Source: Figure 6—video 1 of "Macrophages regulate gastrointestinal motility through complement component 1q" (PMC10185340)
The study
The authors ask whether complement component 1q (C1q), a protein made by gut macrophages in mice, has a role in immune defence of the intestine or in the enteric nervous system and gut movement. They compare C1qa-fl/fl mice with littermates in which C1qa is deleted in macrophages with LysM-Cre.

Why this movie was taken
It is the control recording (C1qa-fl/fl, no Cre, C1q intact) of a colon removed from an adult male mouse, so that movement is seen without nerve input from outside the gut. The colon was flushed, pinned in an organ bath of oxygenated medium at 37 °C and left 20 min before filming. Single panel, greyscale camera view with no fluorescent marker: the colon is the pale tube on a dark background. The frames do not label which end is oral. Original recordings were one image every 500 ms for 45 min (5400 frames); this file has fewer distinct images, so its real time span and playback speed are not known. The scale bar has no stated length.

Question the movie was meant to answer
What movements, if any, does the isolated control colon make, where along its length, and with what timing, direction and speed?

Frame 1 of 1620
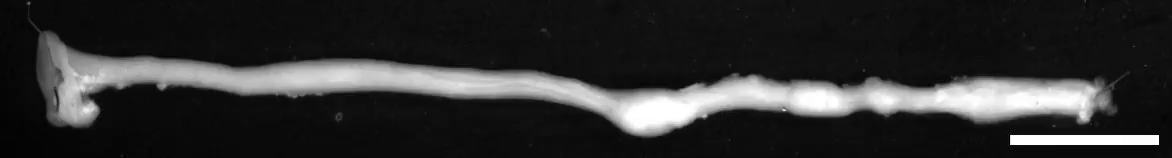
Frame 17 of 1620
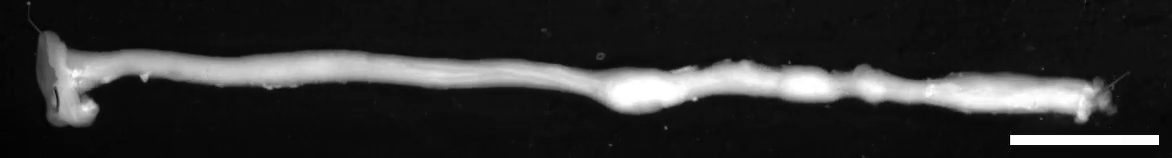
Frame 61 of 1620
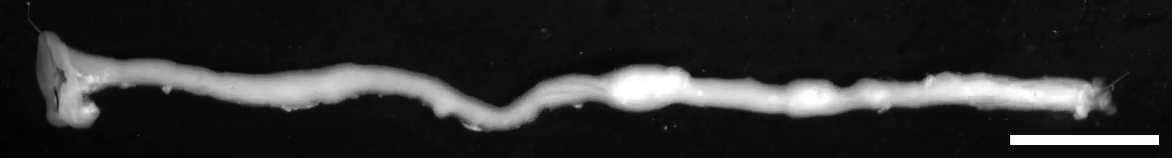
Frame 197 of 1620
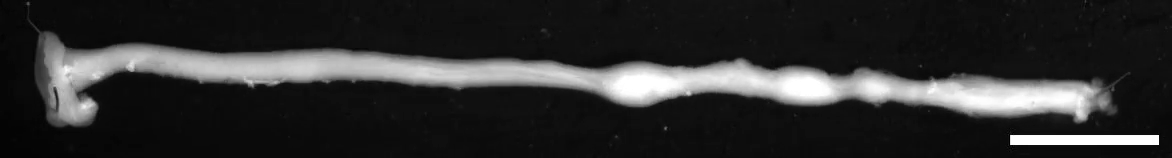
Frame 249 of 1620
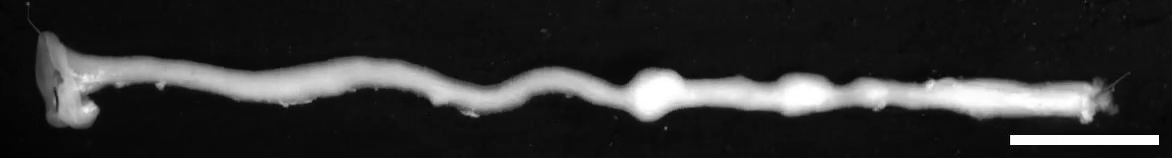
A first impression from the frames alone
The bulge's near boundary moves away from the flared end in steps, then nearly stops once contractions enter the bulge. Seen: compared at rest, the boundary lies progressively farther from the flared end up to about the seventh cycle (139, 278, 693, 785, 949, 1073). It then stays almost in place at 1109, 1293, 1432 and 1570. This corrects my summary, which called the shift steady. Inference: early contractions may ratchet contents along relative to the wall. Once contents are packed against the next neck, each stroke may only move them forward and let them flow back. The switch from net transport to mixing would then come from outlet resistance, not from a weaker motor.

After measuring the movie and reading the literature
Trapped colon contents advance, then slosh back and forth
In one isolated mouse colon, trapped contents crept a few millimetres along the wall until two lumps merged; after that, all three fully filmed contractions pushed material forward into the far bulb and it flowed back, while the contents' near edge kept creeping, apparently more slowly.

What cannot be claimed comes first. Outlet pressure and force were not measured and the neck was not opened, so the proposed cause, outlet resistance, is untested. With ten rests, a stop in the edge's advance is not shown: a break after the seventh rest does not improve on a straight line in any of four measures, and the last rest moves forward again. All comes from one colon.

The shift itself is real. The near edge moves from 637 to 705 px over ten rests. Two fat tags on either side stay 211-224 px apart in eight of eight frames, while the edge passes from 0.68 to 0.88 of the distance between them. Contents, not just wall, have moved; wall movement accounts for about 30%. Steps after the seventh rest are smaller in four of four measures, without a statistically secure break.

The clearer change is inside the bulge. The two lumps merge in event seven. In each of the three complete later events, the part nearest the flared end loses about a third of its estimated volume, the far bulb gains, and both return to about their previous size; a fourth is cut off by the end of the film. None of events one to six shows that exchange. Direct views agree. The balance is not exact in event eight, and out-of-plane motion limits the estimate.

Compaction against a narrow neck, then sloshing, is the simplest account: the neck remains 21-24 px wide and the filled segment becomes shorter and wider at roughly constant volume. Several measurements pull against a strong version. The neck was narrow from the start. Volume beyond it rises about 5%, so a small leak remains possible. The edge also slips back during early rests, so fallback is not unique to the late phase. Later contractions run further through the bulge, but the pull towards the flared end is slightly smaller, so a change in motor pattern is neither shown nor excluded.

The paper plots this recording in Figure 6G, where stepping and levelling can be seen, but I found only frequency, period and velocity analysed. Figure 6 supplements show other experiments. The nearest opened paper describes backflow against an obstructed outlet in rat; stepwise pellet advance with slip and stalls is known in mouse. What remains new is the order of events in one colon. The C1qa-deleted movie shows no such exchange, but has no comparable packed mass.

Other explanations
(1) No switch in edge advance, only steady or gradually slowing creep: a line fits as well as a break. About 50% for the edge alone; compatible with the exchange result.
(2) Motor change: distension recruits longer or stronger contractions. Later waves run through the bulge and outflow blockage evokes strong long contractions in mouse colon in print (PMC7040375). About 40% as a contributor; not separable without pressure or an opened neck.
(3) Wall lengthening or bending: against it, tags 211-224 px apart in 8 of 8 frames. It can account for about 30% of the lab-frame shift; under 5% as sole cause.
(4) Dimming, saturation or out-of-plane motion: tube brightness falls 198 to 175, background flat (the saturated scale bar is uninformative). Three thresholds and a gradient edge agree. Under 5% for the advance. Out-of-plane motion limits the volumes to roughly 10-15%, smaller than the late 27-38% changes of baseline-volume in the near part (computed from a check: 119 to 79, 108 to 74, 106 to 74, i.e. 34%, 31%, 30%).
(5) Rest-phase sampling: early within-rest slip is as large as one step; adds noise and helps explain why a break cannot be shown.
(6) Leak past the neck: small loss not excluded; bulk emptying is not seen. About 15% for a small leak.

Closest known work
NEAREST: PMC3618275 (opened), isolated rat colon: contents flow back after long-distance contractions, also 'when the outlet was obstructed'; in tandem contractions contents enter a relaxed part and flow back because the distal contraction blocks them. Same: forward-and-back exchange against a blocked end. Differs: rat, cannulated and fluid-filled, no cycle-by-cycle compaction before it.
PMC7040375 (opened), isolated mouse colon: stepwise pellet movement by CMCs (2-5 to expel), slight oral slip, stops of minutes, strong contractions on outflow blockage. Same: stepwise advance, slip, stall. Differs: inserted pellets or perfusion, no merger of soft native contents.
PMC3997013 (opened), rabbit: passive dilation when outflow is resisted. Same mechanical state inferred for the far bulb; there with pressure.
PMC8355373 (opened), mouse: incomplete expulsion, half the colon contracted and the rest distended.
PMC4021129, PMC9837477 (not opened; search openings only).
LEFT AS NEW: only the sequence within one colon, compaction and merger of residual contents followed by bulk exchange.

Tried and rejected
Step-and-stop model of edge position (not better than a line). Automatic tracking of the proximal tag (jumps), replaced by hand reading in 8 frames. Near/far width ratio for events 1-6 (edge mis-tracked), replaced by neck-relative widths and volumes. Statement in my first draft that early points near the neck barely narrow: withdrawn (event 3). My earlier figure of 62 px for the early pull: replaced by 50-61 px. Late rests as the only place with fallback: rejected, since rests 1-5 also slip. Identical consecutive kept frames: none.

